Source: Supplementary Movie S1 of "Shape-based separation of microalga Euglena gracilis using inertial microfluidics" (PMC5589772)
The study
The authors pump a dilute suspension (about 100,000 cells/mL) of the single-celled microalga Euglena gracilis (strain Z, NIES-48, grown autotrophically) through a PDMS microchannel. Cell shape ranges from nearly spherical (aspect ratio 1) to long rods (aspect ratio up to 7). The device has an inlet, a straight channel (40 µm wide, 90 µm high, 4.2 cm long), a gradually widening expansion region and five outlets. They measure where cells travel across the channel width as a function of shape.

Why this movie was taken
It shows the expansion region, downstream of the straight channel. The printed label gives the flow rate, Q = 300 µL/min (Reynolds number 77). It is a single-panel, high-speed, greyscale microscope view from above; no fluorescent marker is mentioned. Exposure was 1 µs; frame rate and elapsed time are not given. There is no scale bar. The file repeats frames (about 121 of 318 are distinct). Dark specks present in both the first and last frames are not explained.

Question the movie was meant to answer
Where across the channel width do cells of different shapes travel in the expansion region, and is position related to shape?

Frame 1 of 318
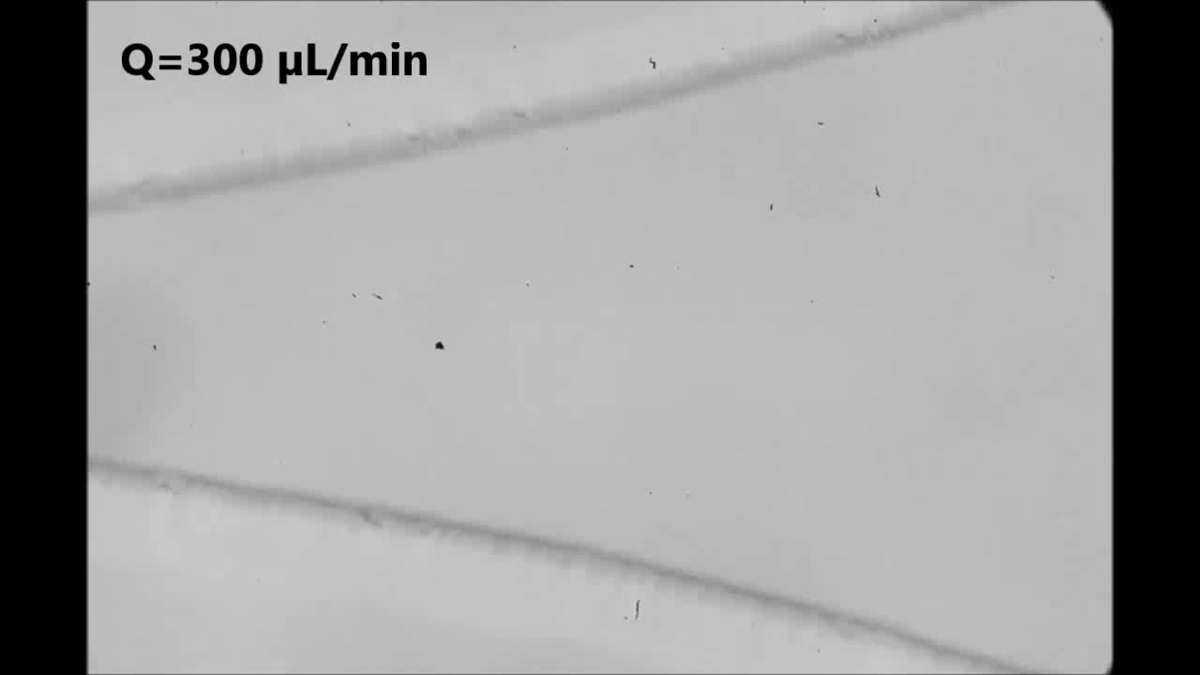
Euglena gracilis is a single photosynthetic cell enclosed by a pellicle, a set of interlocking protein strips beneath the plasma membrane, over microtubules. Known work shows that these strips can slide, letting the cell round up or lengthen, and that shape also varies with physiological state. Its flagellum drives swimming at roughly 100 µm/s, but here the mean flow in the straight channel is about 1.4 m/s (from the stated flow rate and cross-section), so cells are essentially passengers for the roughly 30 ms they spend there.

At this Reynolds number, shear-gradient lift pushes particles toward the walls and wall lift pushes them back. Rods tumble in shear, and their sweeping ends probably meet wall repulsion sooner, which would hold them nearer the midline than spheres. The expansion slows the flow and spreads neighbouring streamlines, making such differences readable. The experiment asks whether shape predicts lateral position.

For now, the diverging walls enclose a sparse or empty stream, and no cell can be identified with confidence. Similar dark specks lie both inside the channel and beyond its walls, where no cell could be flowing, so even rod-like ones cannot count as Euglena unless they move downstream. No sorting can be judged yet.

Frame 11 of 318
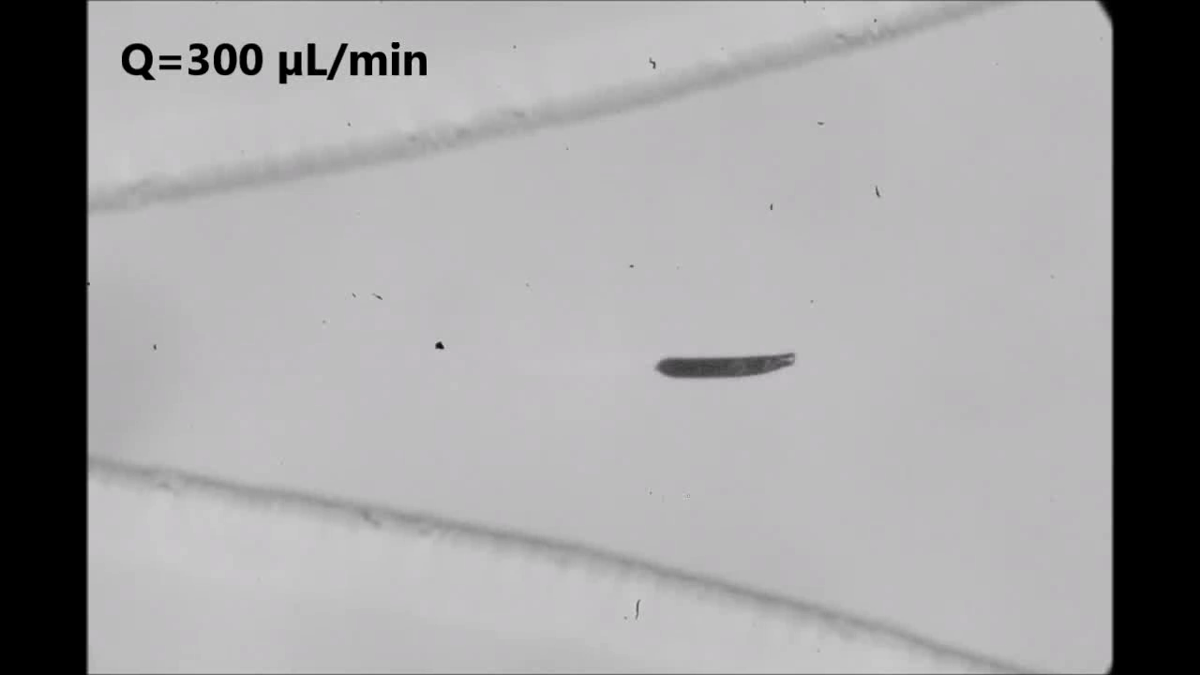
One elongated Euglena enters the expansion and is carried downstream close to the midline, the first clear cell here and the first test of the rod prediction. It is about six times as long as wide, and it lies only slightly off-centre, about 14% of the half-width out. Its small sideways drift largely follows the spreading stream. One rod cannot show sorting.

Successive advances shrink by about a quarter as the walls diverge, as expected for a passive cell in slowing flow, although repeated frames make timing approximate. The cell keeps its length and slight bend and does not tumble. Near the midline shear is weak, and the pellicle probably has too little time to reshape it, since euglenoid movement takes seconds. The dark interior probably reflects its chloroplasts and other dense contents; the pale, notched leading tip may be the anterior canal opening, but which pole leads is uncertain.

The specks stayed fixed as the cell passed, so they are not flowing cells.

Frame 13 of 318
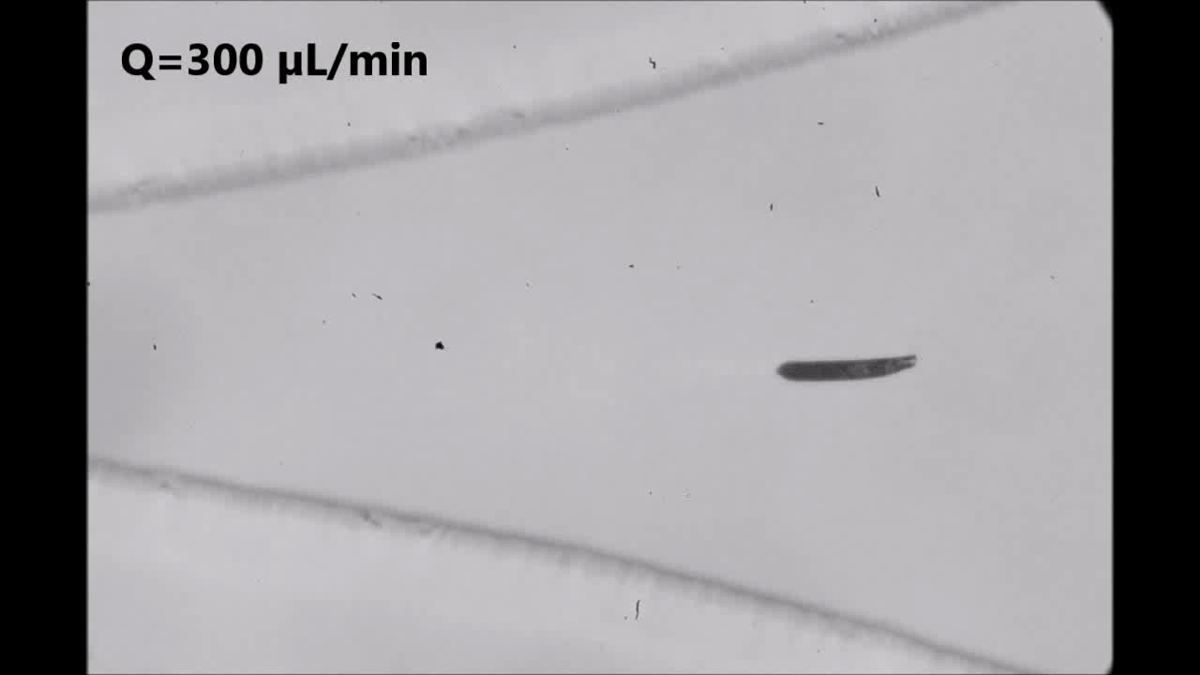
The rod-shaped Euglena is still a passive passenger, moving nearly one body length downstream without changing lane. The walls diverge by roughly a tenth along this stretch and the cell shifts slightly farther from the midline, but it stays at about 13% of the local half-width. That is what following a spreading streamline predicts, so its lateral position was probably set upstream, with little active steering or fresh migration here.

Slowing, widening flow squeezes material along the stream and stretches it across. A parcel of water here should shorten by about a tenth, yet the cell keeps its length and bend within measurement error. The pellicle strips and their microtubules probably make it stiff enough to resist this brief load. The same flow would tend to turn a tilted rod crosswise, but this cell is almost aligned, so the expected turn is only about a degree, too small to resolve here. Its pale, notched tip still leads.

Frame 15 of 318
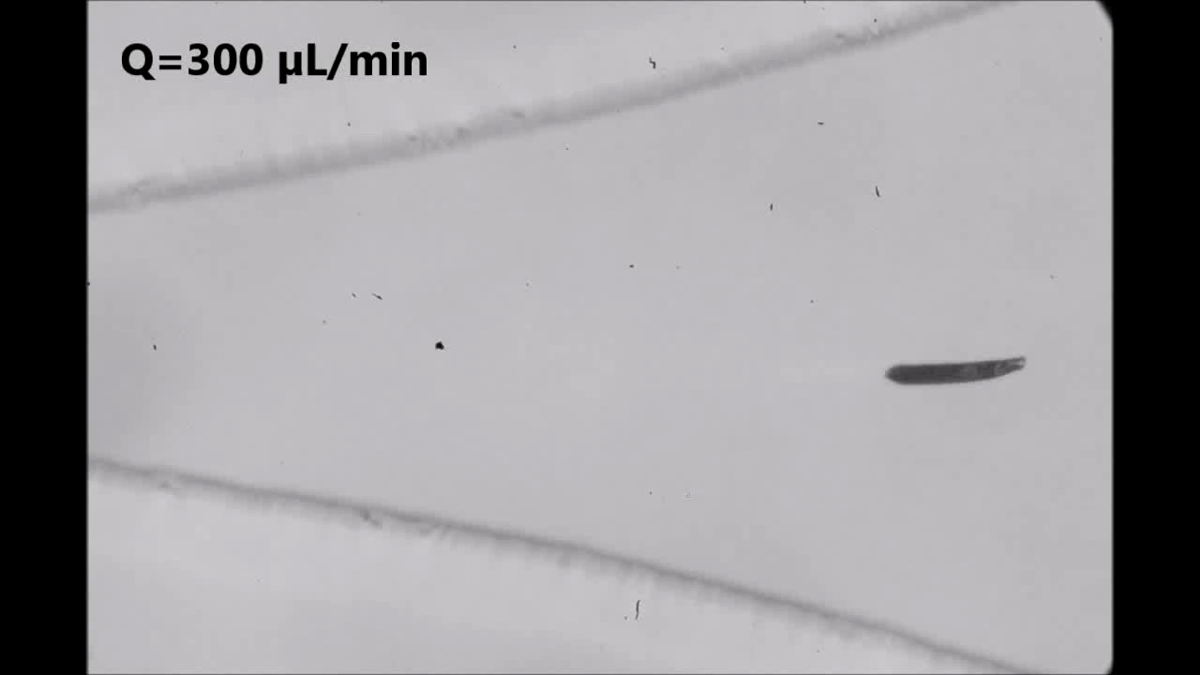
The rod-shaped Euglena keeps the flow lane it arrived in, moving about 0.8 of a body length downstream, a smaller advance than before, as expected for a passenger in slowing flow. The walls diverge by roughly another tenth, yet the cell still lies about 12–13% of the half-width off the midline, so there is still no sign of migration or steering.

The cell's pale patches keep their places along its front half, so it shows no clear roll about its long axis. A freely swimming Euglena is known to roll at about one turn per second and to beat its flagellum 20–40 times per second (PMC11588070). If this cell is a typical 50 µm long, this step lasts on the order of 0.1 ms, far less than one flagellar beat. The patches may be paramylon grains, the nucleus or gaps between chloroplasts. Length and bend hold, but the slight tilt has crept up by 2–3° since the whole cell came into view, the leading tip swinging toward the midline. Shear on this side should swing it the other way, so the spreading flow probably turns it. With no second cell, position cannot yet be related to shape.

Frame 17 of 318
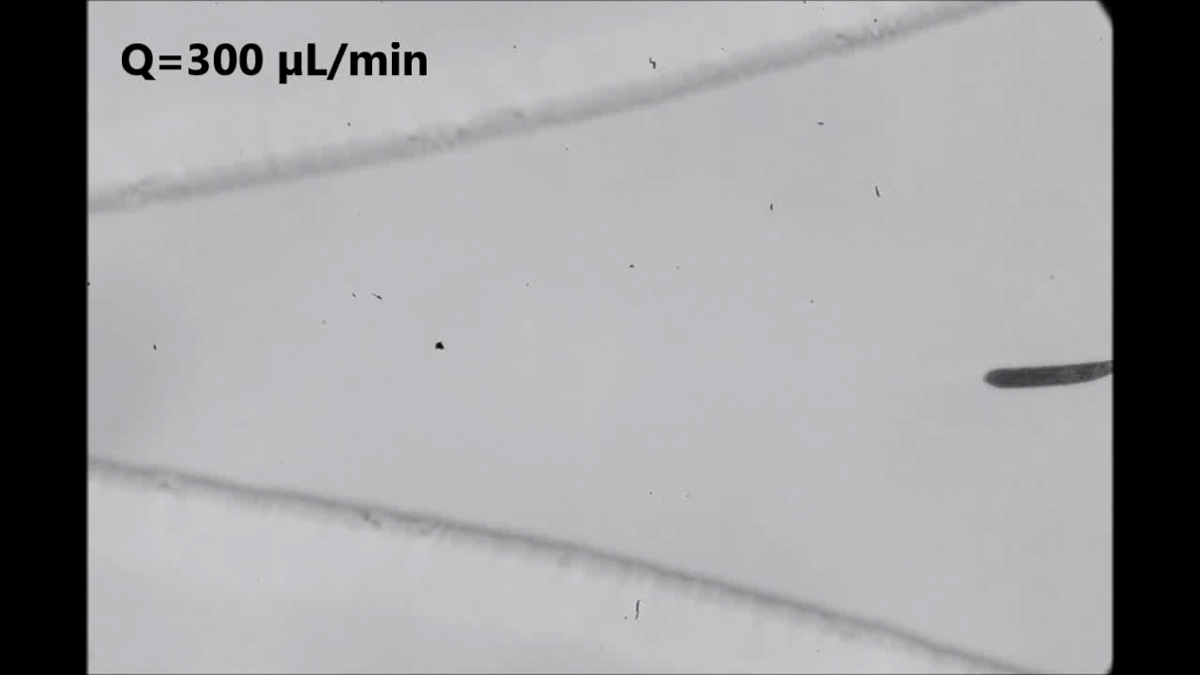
The rod-shaped Euglena is leaving the observed part of the expansion in the same flow lane. It advances only about 0.7 of a body length, less than in the previous step, as expected for a passenger in slowing flow. Its leading tip is already out of view, so the blunt trailing end is the better marker. That end moves slightly away from the midline as the walls diverge, but stays at roughly 14% of the local half-width, within error of its previous value. The cell is following the spreading streamlines, not migrating or steering.

The visible body keeps its width, gentle bend and few-degree tilt, so the pellicle still shows no measurable yielding. The pale patch near mid-body is less distinct. Swimming roll would be far too slow to hide it, so a focus or compression change is more likely than cytoplasmic movement.

This gives one near-midline track for a long rod. Cells of other shapes are needed for comparison.

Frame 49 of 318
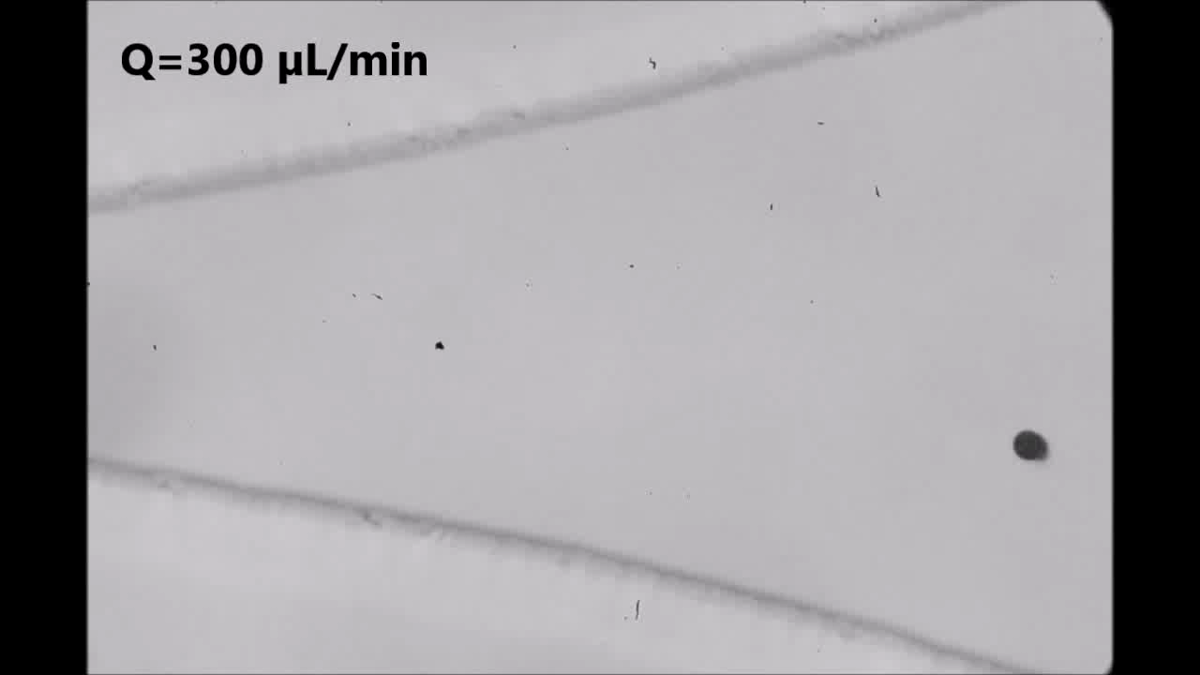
A second Euglena, nearly round, is carried through the expansion after a short empty interval, in a lane clearly farther from the midline than the rod's. This supports the lift prediction: a compact cell has no long sweeping ends, so wall lift probably lets it settle closer to the wall. It still has only one cell per shape behind it. Its body is about 1.4 times the rod's width, which argues against a rod of that girth seen end-on.

The cell enters at about 40% of the half-width and moves away from the midline, but more slowly than the wall does, ending near 33%. Faster core flow probably persists like a broad jet, spreading less than the walls; cell inertia could contribute. Active steering is far too slow.

The outline is almost circular at first, then a small pale tip emerges at the downstream edge and swings toward the nearer wall, until the outline is nearly 1.3 times as long as wide. The tip is probably a cell pole that first pointed along the line of sight and is being rotated into view, in the sense expected where midline-side fluid moves faster. Pellicle sliding is far too slow to push it out in this time.

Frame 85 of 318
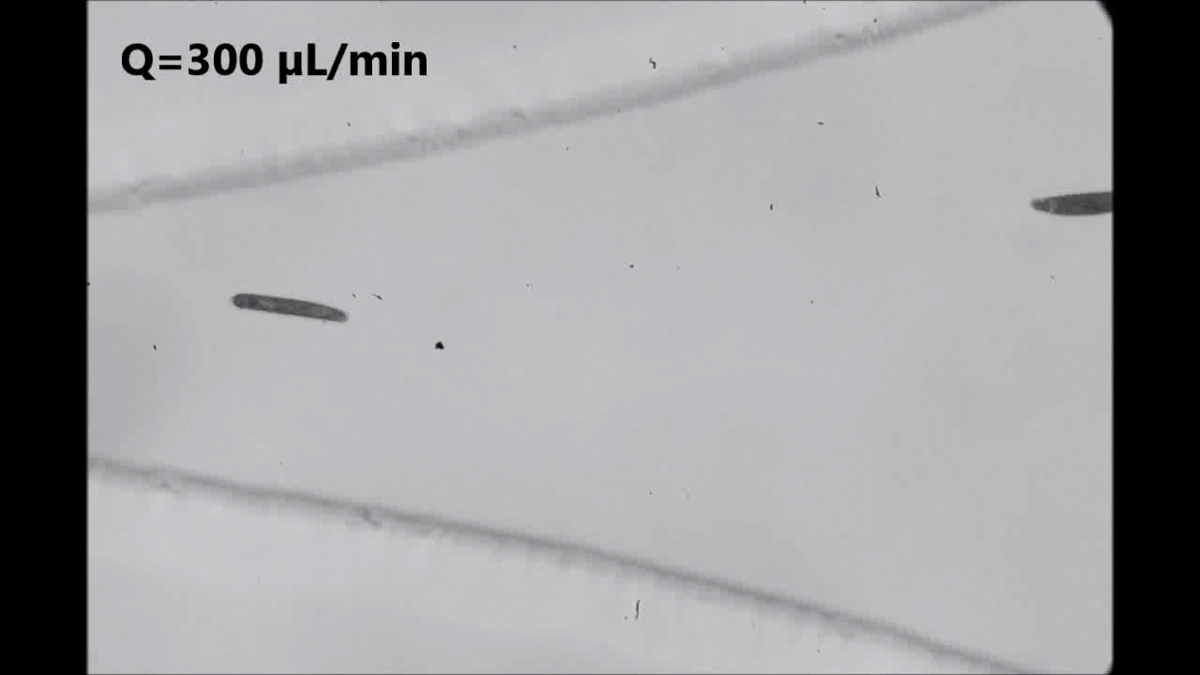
The spread of lanes now complicates the simple shape rule. After an empty interval, a spindle-shaped Euglena about five times as long as wide crosses on the side of the midline opposite the earlier near-sphere, in a lane at least as far out: about 45% of the half-width on entry and roughly 37% later. Lanes on both sides are expected where shear-gradient and wall lift balance. Its advances shrink as the flow slows, and its outline shows no clear change, so it too is a passenger. Its axis turns by about 9° along the way, in the sense expected where midline-side fluid moves faster.

As it leaves, a more slender rod enters at about 19% of the half-width, somewhat outside the first rod's lane. Spindle and rod are nearly equal in length, but the spindle is clearly broader. My earlier idea that long sweeping ends alone hold cells inward is therefore weakened; girth, taper or incomplete focusing upstream may also matter. The rod lies 8–9° across the local stream, perhaps part of a tumble, though one view cannot show rotation. Four cells still cannot establish a trend.

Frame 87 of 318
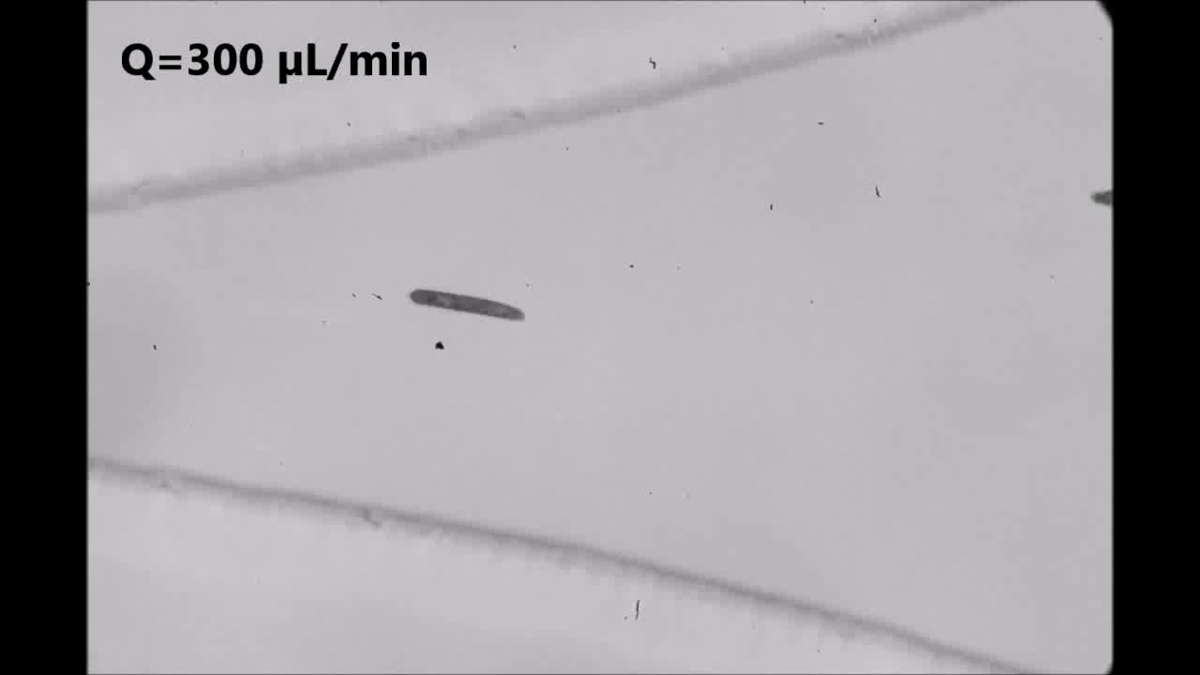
The slender rod stays in an inner lane, its offset easing from about 19% to 16% of the half-width while the walls around it diverge by about a fifth. It moves outward, but less than the walls do, as the earlier outer cells did, so its position again looks inherited from upstream. It moves about 1.5 body lengths, some three times as far as the departing spindle. The channel is about twice as wide at the spindle, which explains much of that gap; the spindle's outer lane, and perhaps a different depth, probably slow it further.

The rod's tilt grows by about 2°, its leading tip swinging toward the midline. Slowing, spreading flow should turn a tilted rod crosswise in this sense, whereas shear on this side of the midline should turn it the other way. I therefore now favour expansion-driven turning over a tumble for this step, although 2° is only slightly above measurement error. Length and gentle bend hold, so the pellicle again shows no measurable yielding.

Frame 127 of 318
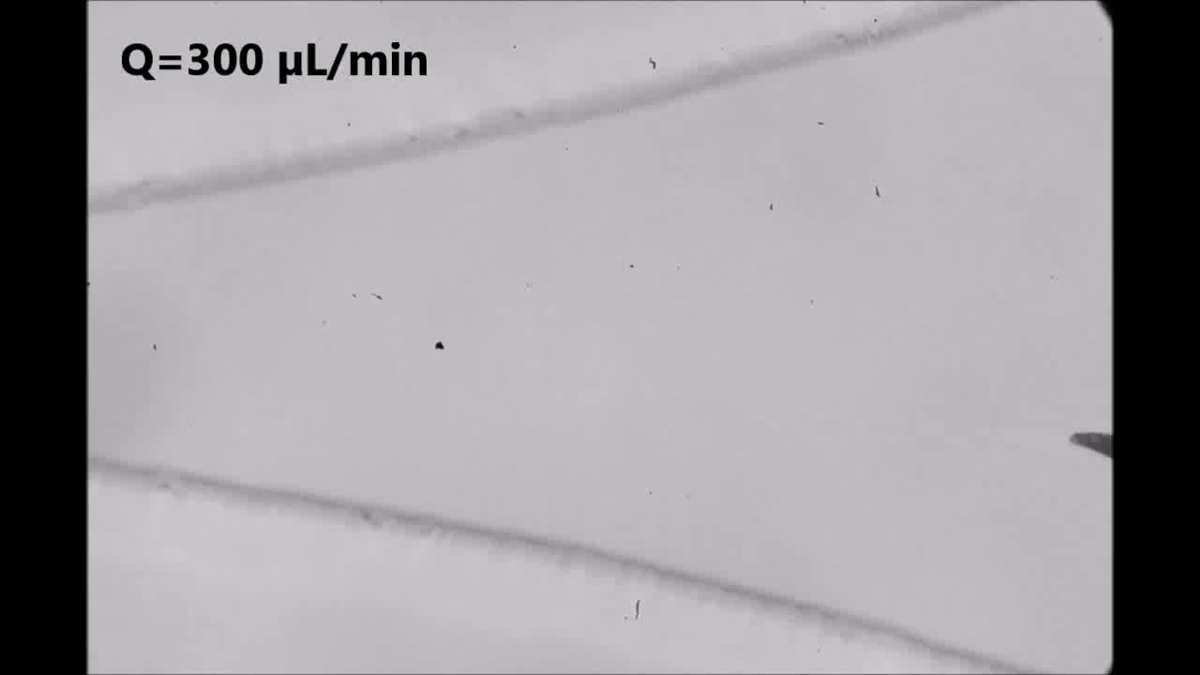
The slender rod leaves in an inner lane, at about 13–14% of the half-width, while its tilt grows from about 10° to 17°. That strengthens expansion-driven turning as the explanation.

After an empty interval, a wedge-shaped Euglena, about 3.3 times as long as wide, travels on the earlier near-sphere's side of the midline. Its lane runs from about 35% of the half-width to 31% as it leaves, so it too spreads less than the walls. It is shorter than the rod but distinctly thicker. Three broad cells have now taken outer lanes and two slender ones inner lanes, which fits girth mattering; inertial lift is known to rise steeply with particle size. However, the first rod was nearly as broad as the spindle, so girth alone fits poorly, and five cells remain too few to separate it from elongation.

Its leading end swings through about 25°, from pointing toward the midline to pointing toward the wall, the sense expected where midline-side fluid moves faster, so stronger off-centre shear probably drives this turn. The blunt end leads and the tapered, probably posterior, end trails; no flagellum is resolved to confirm this.

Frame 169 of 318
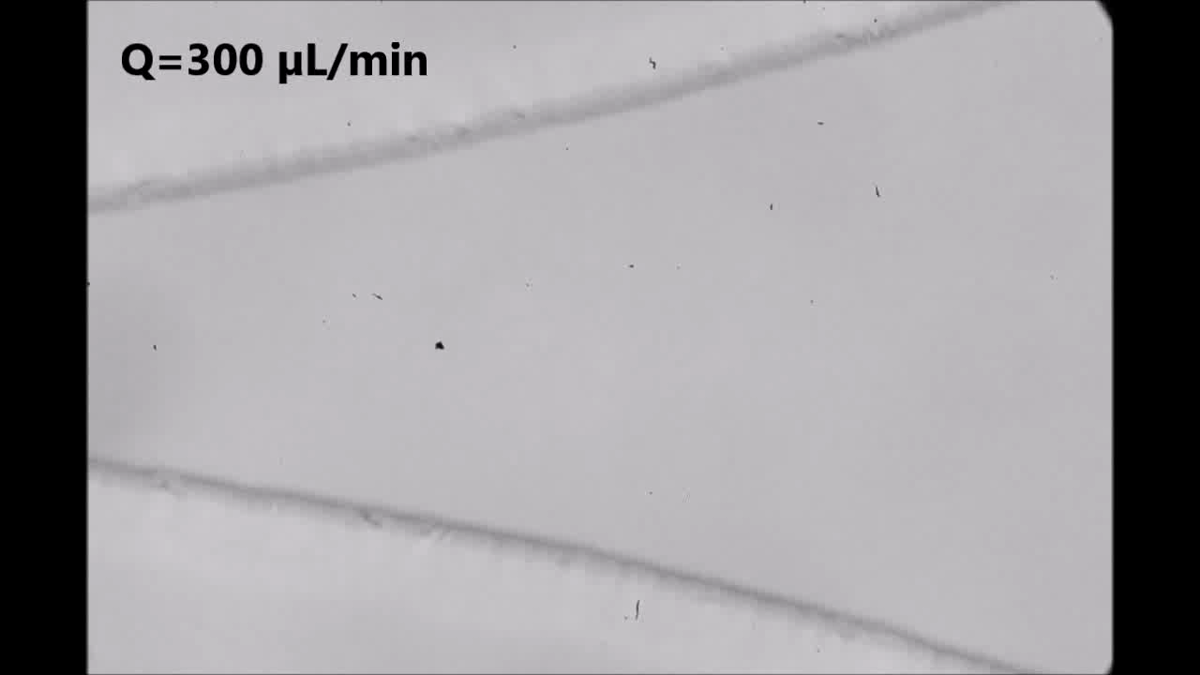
After the wedge-shaped Euglena leaves, a second nearly spherical cell travels an outer lane on the opposite side from the first near-sphere. It is about 1.1 times as long as wide and lies about 48% of the half-width off the midline when first seen, then about 39% near the exit. Outer lanes on both sides are what paired lift equilibria predict, although this larger cell runs somewhat farther out. With six cells, both round ones run wide and both slender rods run close in, but the outer spindle and wedge leave girth and elongation entangled.

The cell rotates through about two-thirds of a turn as it crosses. A pale patch travels from its midline-facing side past the downstream end and the wall side to the upstream end, and the slightly longer axis turns with it. The sense is the one expected if midline-side fluid moves faster, and each step turns the cell less than the last as the channel widens and the flow slows. Shear probably rotates the whole cell: the patch and outline turn together, and pellicle reshaping is too slow. The stream is now empty again.

